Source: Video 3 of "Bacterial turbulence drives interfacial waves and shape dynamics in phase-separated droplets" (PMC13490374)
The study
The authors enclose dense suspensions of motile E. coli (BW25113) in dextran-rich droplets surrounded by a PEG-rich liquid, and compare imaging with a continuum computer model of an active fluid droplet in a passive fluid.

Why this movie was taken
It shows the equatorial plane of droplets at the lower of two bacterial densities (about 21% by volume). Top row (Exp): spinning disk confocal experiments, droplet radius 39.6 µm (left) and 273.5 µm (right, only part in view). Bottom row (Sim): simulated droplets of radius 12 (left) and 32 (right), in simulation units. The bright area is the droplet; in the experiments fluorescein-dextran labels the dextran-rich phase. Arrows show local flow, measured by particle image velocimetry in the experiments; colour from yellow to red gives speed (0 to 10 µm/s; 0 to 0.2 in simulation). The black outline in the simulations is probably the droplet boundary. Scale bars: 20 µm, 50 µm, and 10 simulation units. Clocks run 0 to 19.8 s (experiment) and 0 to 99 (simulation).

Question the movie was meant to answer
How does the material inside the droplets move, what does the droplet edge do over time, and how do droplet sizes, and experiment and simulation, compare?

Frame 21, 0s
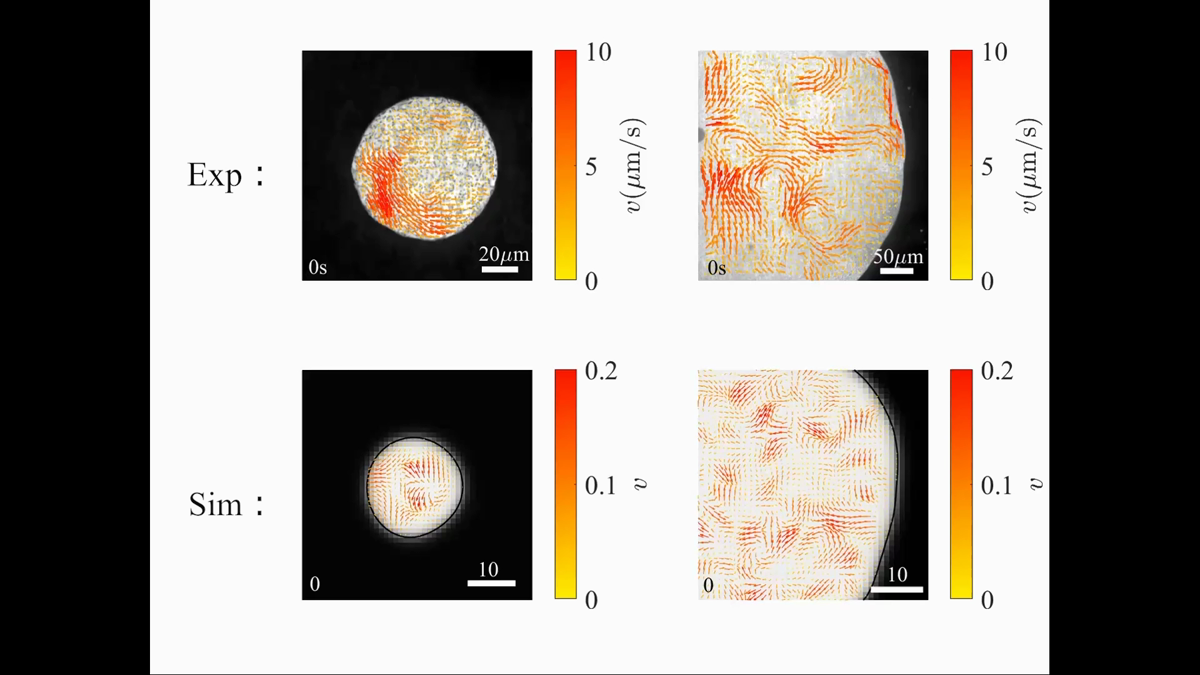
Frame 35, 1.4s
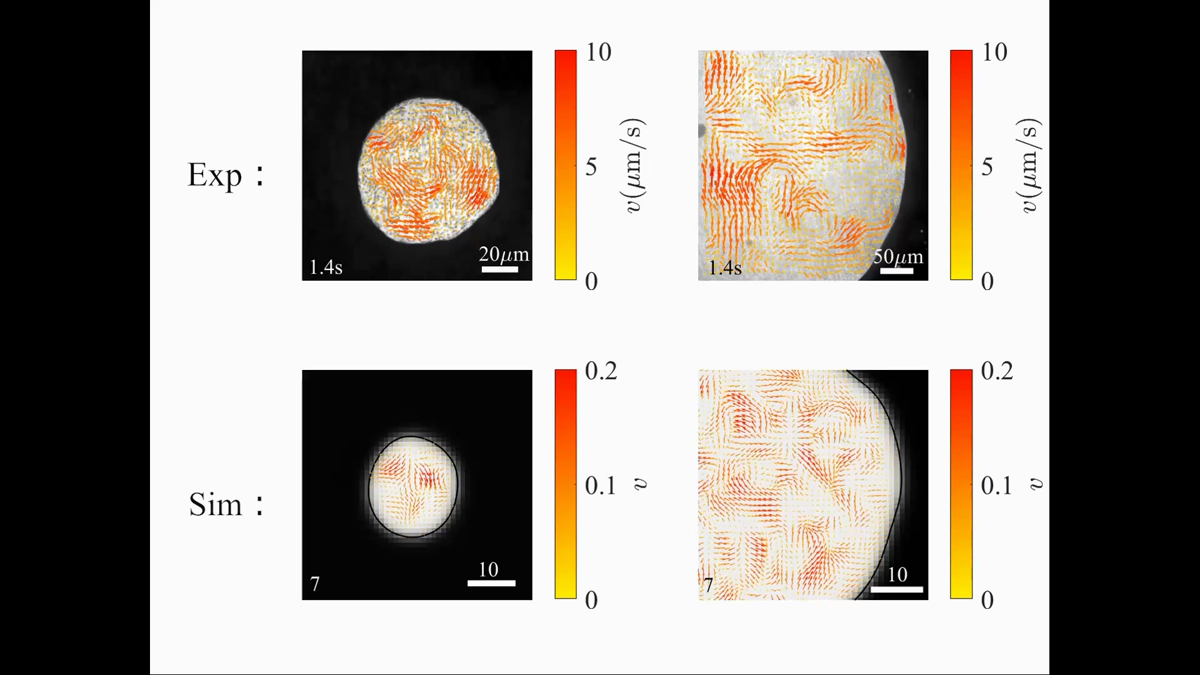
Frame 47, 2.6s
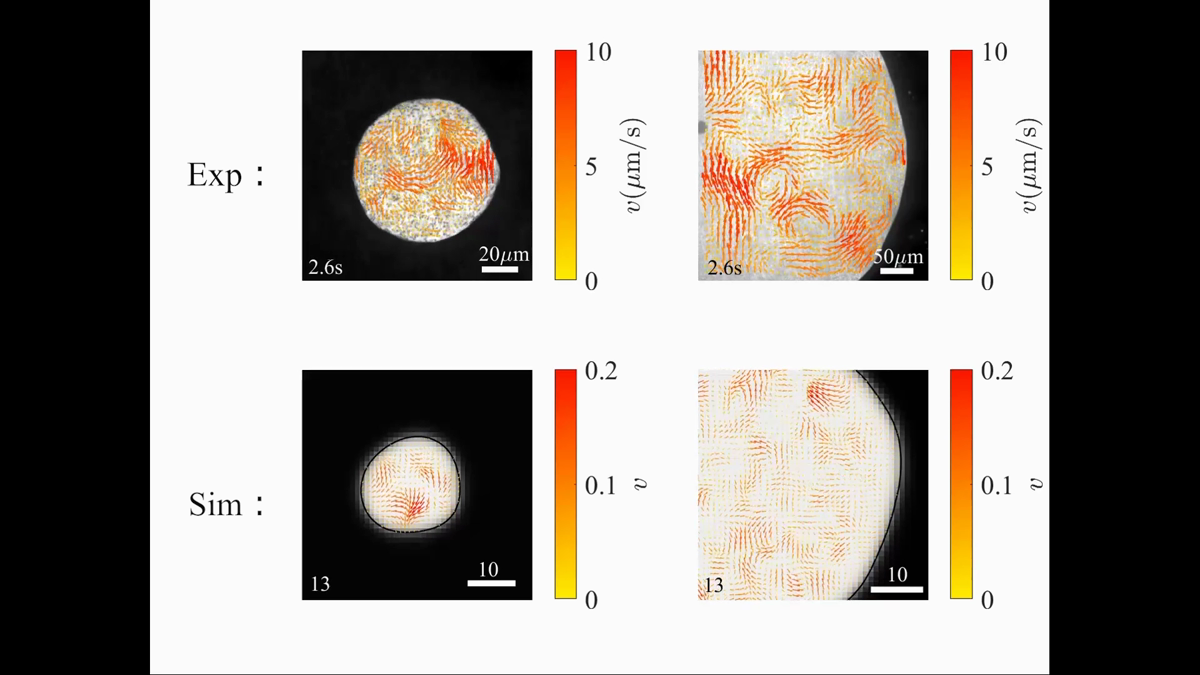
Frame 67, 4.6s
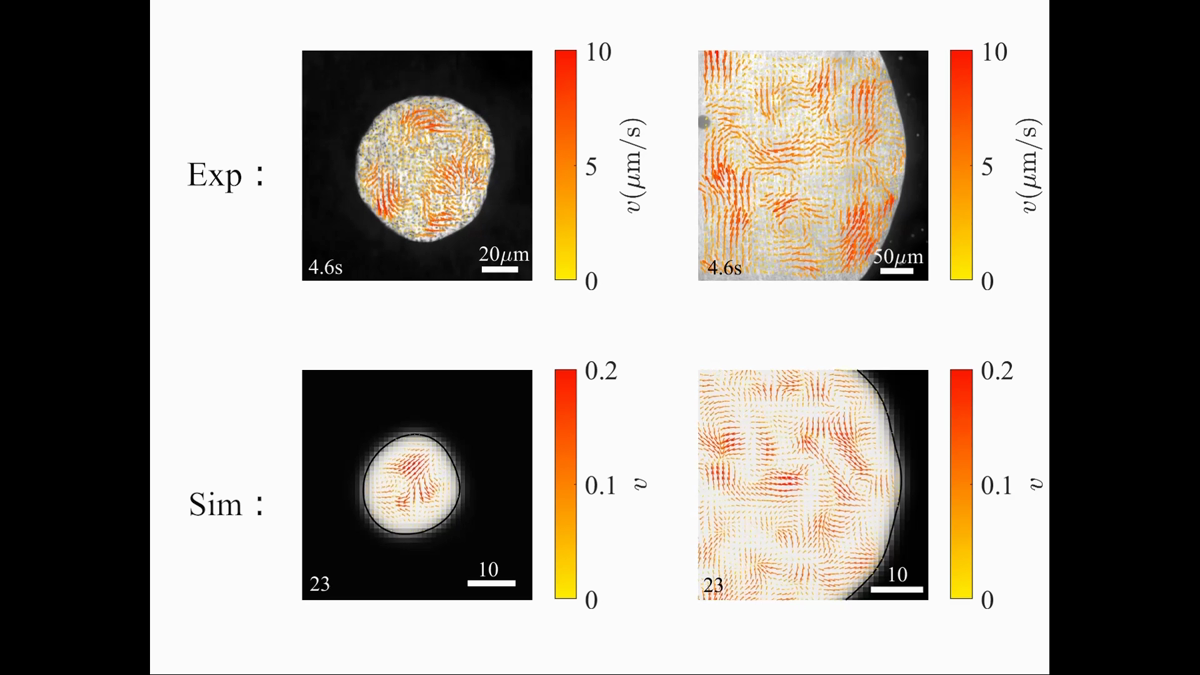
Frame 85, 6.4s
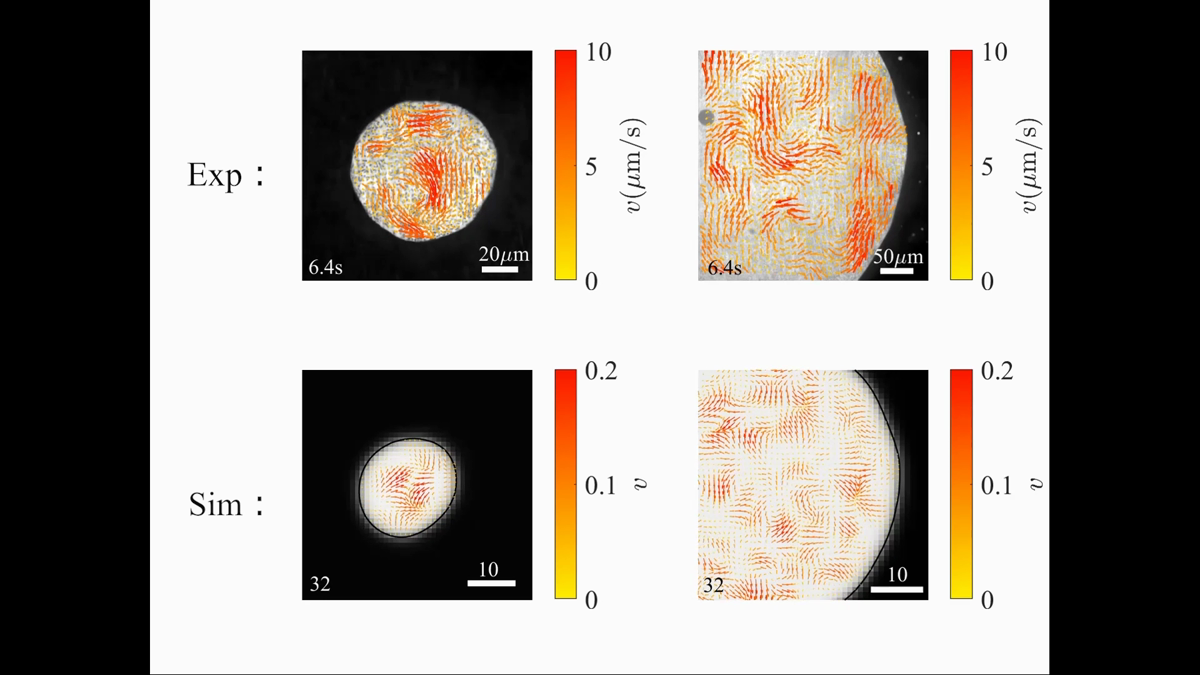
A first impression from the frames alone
Stream width grows with droplet size in experiment but not in the model. Seen: large-droplet jets are tens of micrometres or more wide and last seconds, while small-droplet streams span part of an 80 µm droplet and mostly last about a second. Simulated patches look alike in both sizes. The earlier measurement gave correlation lengths of about 41 and 12 µm in experiment against about 3 units in both simulations. Inference: confinement may select the scale in experiment, whereas the model has a fixed intrinsic length. Coarser velocity sampling in the large droplet could produce much of this.

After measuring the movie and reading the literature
Bigger bacterial droplets hold wider, longer-lived streams
In the one large bacteria-filled droplet shown, streams measure about three times wider and last about five times longer than in the one small droplet, while the model's streams keep one fixed width; the paper already reports the width growth and builds the fixed width into the model, and part of the measured difference comes from how the two droplets were imaged and analysed.

What speaks against the claim comes first. There is one large and one small experimental droplet. Methods image droplets below 100 um at 60x and larger ones at 20x, and in screen pixels the two stream lengths differ only 1.2-fold. Under the harshest match I could make (small windows cut from the large droplet, local mean removed, small-droplet field smoothed to the large panel's scale), the difference shrinks to 15.6 against 12.5 um, with 13 of 14 windows larger. A PIV re-run on raw images, the proper test, was not possible.

The observation is nevertheless in the pixels. Decoding arrow colour as speed and arrow line as axis, correlation length is 8.8 um in the 39.6 um droplet and 30.4 um in the 273.5 um droplet; persistence is 0.64 against 3.4 s. The two simulations give 2.29 and 2.21 units. Removing the whole-frame mean leaves 8.05 against 28.7 um. Smoothing alone raises the small droplet to 13.7 um; reaching the large value needs a box of about 45 um, which cuts amplitude from 0.39 to 0.15 although the large droplet keeps 0.36. Persistence is sturdier: 14 of 14 matched windows exceed the small droplet, smoothed or not (median 2.79 against 1.08 s smoothed). Sampling therefore adds to the length ratio, perhaps strongly, and is unlikely to be everything. Cutting windows and removing their mean also deletes genuine wide flow, so that test is conservative (inference).

The source paper already reports this. Flow length grows sublinearly with radius, in 4 of 4 plotted droplets, about R^0.6, and the supplement calls it a confinement effect. Three of those four fall under the 60x rule and still rise from about 10 to 26 um, better evidence than this movie gives. The model's length is set by a parameter, and the authors convert units separately for each droplet because the experimental length varies. The nearest other paper I opened, PMC11481389, finds a square-root growth with confinement height between solid walls.

So the fixed model length is a stated design choice, and confinement as cause remains untested: activity, density and distance to the substrate were not varied separately. Left over are a possible growth of lifetime with size, seen in one pair of droplets, and an inconsistency between about 20 um in the text and about 14 um in the plot for the small droplet. The finding is ordinary for this paper and scores low.

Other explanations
1) Coarser sampling at 20x. For: objective switches at 100 um; smoothing alone lifts the small droplet from 8.8 to 13.7 um, and smoothing plus window and mean matching leaves 15.6 vs 12.5 um. Against: a box of about 45 um is needed to reach 31.6 um and cuts amplitude from 0.39 to 0.15, while the large droplet keeps 0.36; with frame mean subtracted that box gives only 21.9 um against 28.7; box averaging reaches at most 1.34 s persistence against 3.3-3.4 s; the three 60x droplets also rise. Contributor about 90%, sole cause about 12%.
2) Small window or mean subtraction. Against: whole-frame subtraction keeps 8.05 vs 28.7 um; unsubtracted discs keep 29.8 um. For: subtracted discs fall to 15.6 um. Sole cause about 5%.
3) Noisier velocity in the small droplet. Averaging it over 3.4 s gives only 12.8 um. Sole cause about 5%.
4) Different activity or density per droplet. Mean decoded speeds are similar, 0.345 vs 0.316 of scale, but 1 droplet per size cannot exclude it. About 10%.
5) Distance from the substrate, which rises with radius in sedimented droplets. Inseparable from radius here; fits the wall-height effect in PMC11481389.

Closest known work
PMC13490374 (source, opened): the same width result at 4 radii and the same model design; left over are persistence time and a matched-resolution test. PMC11481389 (opened), nearest other paper: bacterial turbulence between solid walls, L_vv (1/e) grows as sqrt(H-H0); same kind of effect, different confinement (slab height, not liquid droplet radius). PMC11929451 (opened by keyword): bacteria in wells, typical vortex size 40-50 um; no l_v against R scaling in the passage returned. PMC5601458 (abstract only): microtubule gel with one length scale. Perez-Estay et al., PNAS 2026: cited in the review file, not found by search, not opened.

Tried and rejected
First script failed on a missing library. PIV on the movie itself was not attempted because arrows cover the texture. Movie 2 has no flow field. Tested as sole causes: coarse sampling, temporal averaging, window cropping, mean subtraction, estimator floor; none alone removes the difference, but combined matching cuts the length ratio from 3.5 to about 1.25. Two statements of my first draft are corrected: averaging can lift small-droplet persistence to 1.34 s, not 1.2 s at most; and whole-frame mean subtraction does not erase the length difference, whereas subtraction within cut discs takes much of it. Smoothing an axial field only approximates coarser PIV.

